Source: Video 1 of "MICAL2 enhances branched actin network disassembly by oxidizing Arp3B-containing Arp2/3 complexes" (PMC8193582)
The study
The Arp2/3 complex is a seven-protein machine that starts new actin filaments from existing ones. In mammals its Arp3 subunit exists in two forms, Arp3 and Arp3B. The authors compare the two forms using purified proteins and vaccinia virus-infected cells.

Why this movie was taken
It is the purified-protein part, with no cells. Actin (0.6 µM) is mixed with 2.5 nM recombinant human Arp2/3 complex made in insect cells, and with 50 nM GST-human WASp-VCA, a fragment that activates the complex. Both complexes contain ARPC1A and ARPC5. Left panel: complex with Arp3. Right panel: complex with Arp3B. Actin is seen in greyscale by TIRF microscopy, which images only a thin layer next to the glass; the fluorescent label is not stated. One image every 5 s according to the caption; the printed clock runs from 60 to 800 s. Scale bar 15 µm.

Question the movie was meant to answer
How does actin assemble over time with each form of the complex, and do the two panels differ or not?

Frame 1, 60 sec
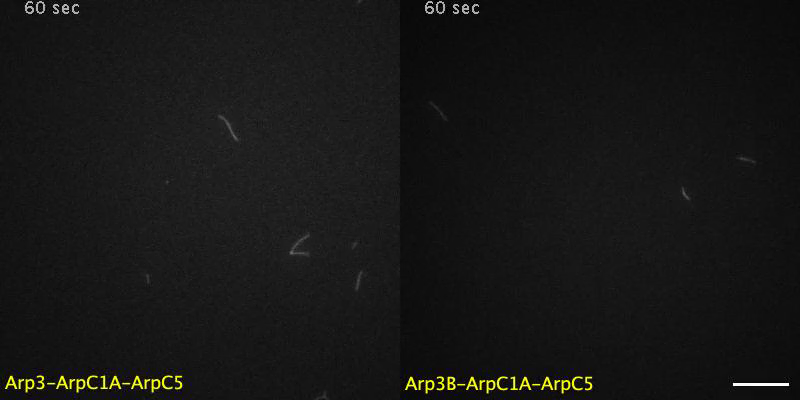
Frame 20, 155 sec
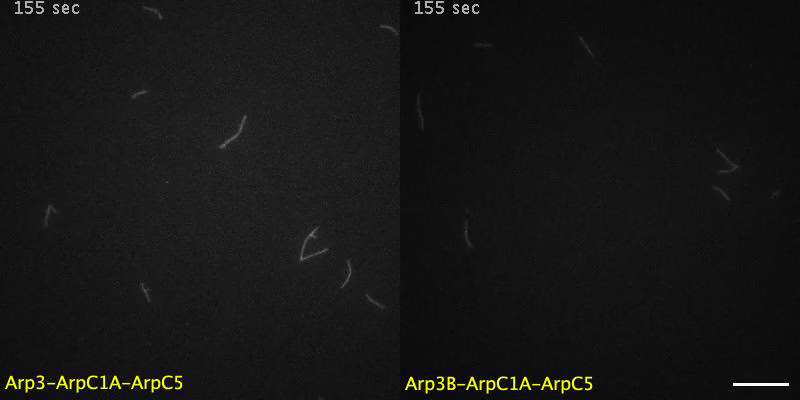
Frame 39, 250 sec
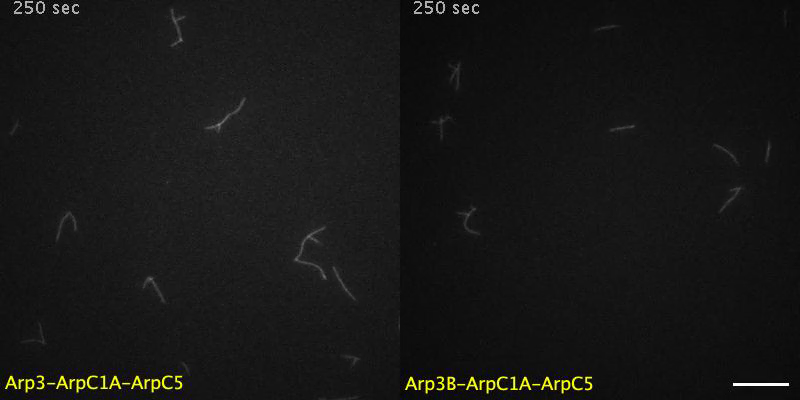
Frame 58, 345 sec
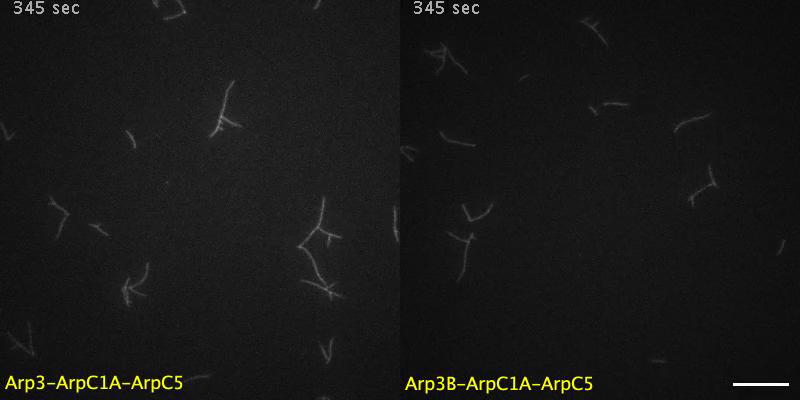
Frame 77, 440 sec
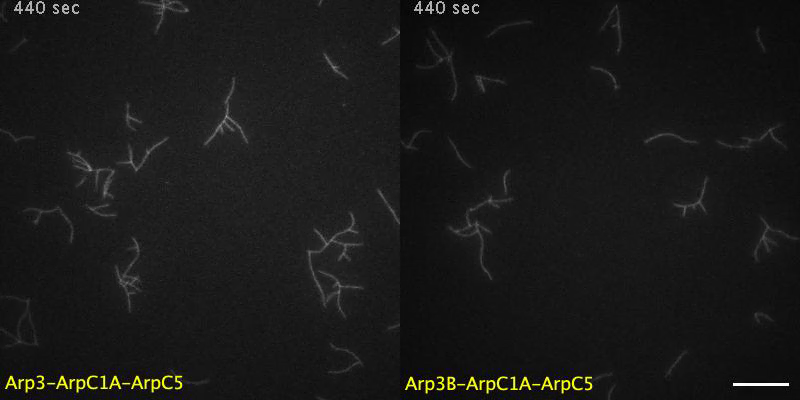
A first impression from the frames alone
The founding V joint opens and closes like a hinge, so it may not be an Arp2/3 branch. Seen: by eye the angle between the two arms is roughly 50 deg at 60 s, 75-100 deg at 80-100 s, nearly closed (about 20-25 deg) at 120 s, about 75 deg at 165 s and about 45-50 deg at 185 s. Both arms stay several micrometres long and visible. At 535 s the lower arm no longer reaches the vertex, and by 545 s it does again. Known: Arp2/3 branches are fairly stiff around 70 deg. Tilt is a poor explanation while both arms lie largely in a thin imaged layer. Inference: the joint may be two filaments held at one point, for example an incomplete break, two ends stuck to the same spot on the glass, or filaments linked by dimeric GST-VCA with Arp2/3. Note 1 favoured a branch, and this weakens that. It also means that persistent joining alone does not prove a branch.

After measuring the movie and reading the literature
Swinging V of actin is an ordinary branch
The two arms of one early V-shaped actin assembly swing visibly from image to image, but close to their meeting point the angle averages 69 degrees and varies no more than in most of eight ordinary branches of the same movie, so the V is best read as a normal Arp2/3 branch with flexible arms.

What cannot be tested comes first: Arp2/3 is not labelled and there is no monomeric-VCA or Arp2/3-free control, so the molecule at this vertex is unknown. What can be tested is whether the joint moves more than an ordinary branch.

An Arp2/3 branch is a fairly stiff junction near 70 degrees. The first reader saw the arms of one V swing and suspected something else. The swing is real: with arms taken as 3-µm chords, the angle over 95 frames runs from 25 to 116 degrees, SD 17.7. Chords, however, include arm bending. Nearer the vertex the spread falls to 12.7 degrees at 1 µm around a mean of 69, and only 3 of 95 frames lie outside 45-95 degrees. Straight-arm refits within 5 px give 69.3 and 11.9. The almost closed frame 13 is a weak point: 63 degrees by curved fit, 45-48 by straight fits.

Of eight clear side branches in the two panels, five vary more than the V at 1 µm and three less; at 3 µm seven vary more. The fit can see looseness: a synthetic free hinge gives an SD of 37 degrees. Of two further Vs, the Arp3B one resembles the controls (SD 15.3), while the left-panel one is looser (20.1), partly because its folded frames are hard to fit. I therefore claim nothing about Vs in general.

Growth also fits a branch. Both arms lengthen at about equal rates, 30 and 28 nm/s by the printed clock. On the upper arm the tip advances while the first side branch shows no significant outward shift from the vertex, so growth is at the outer end. The lower arm's polarity is inferred from its rate. A half-broken filament should have one slow tip. A fixed spot on the glass is excluded by the wandering vertex. A stiff GST-VCA or cluster link near 70 degrees cannot be excluded.

In frame 96 about 3 µm of the lower arm fades almost to background and returns in the next frame. Leaving the thin imaged layer is the simplest reading, though unproved.

The paper's text, Figs. 2 and S1 and the review history give branch counts and lengths, and I found no angles in what I read. Published TIRF control branches average 74 ± 8 degrees. The finding is ordinary; what remains is the caution that multi-micrometre arm angles do not test a joint. Separately, the Methods' 10-s interval fits the growth rate better than the legend's 5 s.

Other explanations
1. Incomplete break or kink in one filament, about 0.02. Against: equal growth of both arms with outer-tip growth shown for the upper; no reason for 69 deg.

2. Both ends stuck to one spot on the glass, about 0.02. Against: the vertex moves, SD 2.0 x 1.5 µm, median step 0.90 and largest 3.2 µm. A moving surface tether is not excluded.

3. Two filaments joined by dimeric GST-VCA, with or without Arp2/3, not as a branch, about 0.08. For: equal growth, and a vertex 1.42 times as bright as the arms, though blurred overlap also gives this. Against: a loose link predicts a broad angle (37 deg if free). A stiff link near 70 deg would look the same as a branch.

4. A branch junction softer than usual, about 0.03. Against: 5 of 8 controls vary more.

5. Frame 96 as detachment and re-joining: unlikely, since the same geometry is back 5 s later by the printed clock. A stretch leaving the thin imaged layer is simpler; neither is proved.

6. Out-of-plane tilt adds an unknown part to every projected angle, V and controls alike. Frame 96 suggests that arms do leave the layer at times.

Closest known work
Nearest: PMC7522023 (passages opened). TIRF of Arp2/3 branches, control angle 74 ± 8 deg (12 filaments, 168 images), 48 ± 15 deg and down to almost zero on myosin 1b. Same: repeated branch angles by TIRF, mean near 70. Differs: stabilised filaments, motor force. Left as new here: only the measured scale dependence of one V with its controls, a technical point.
PMC3762362 (passages opened): dimeric VCA leaves before daughter growth, which makes a lasting GST-VCA link less likely; yeast complex.
PMC10152144 (passages opened): VCA destabilises branches and pointed-end Arp2/3; no linked V in the passages returned.
PMC10918085 (passages opened): branch-junction structure with a bent mother; no junction fluctuations in the passages returned.
PMC7755917 (listed only): branch junction in cells.
Older measurements of junction stiffness are recalled, not found in the open index, and not used as a test.

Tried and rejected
First automatic tracking slid onto the upper arm in a number of frames and gave false angles of 105-200 deg; refitted from hand seeds. Curvature-bound artefact tested: at the bound in 0 of 95 frames. Simulation with persistence length 9 µm gave too much spread. Lower-arm tracing failed in frame 13 and came out short in a few others, so robust slopes are used. Control tracks are mostly late (frames 62-95) and need three resolved arms, so nearly closed branches may be missed; this would make controls look tighter, not looser. The barbed side was taken as the smaller median angle, which biases their mean. My first draft said the other two Vs behave alike; the left-panel one does not clearly do so, and its folded frames are poorly determined.

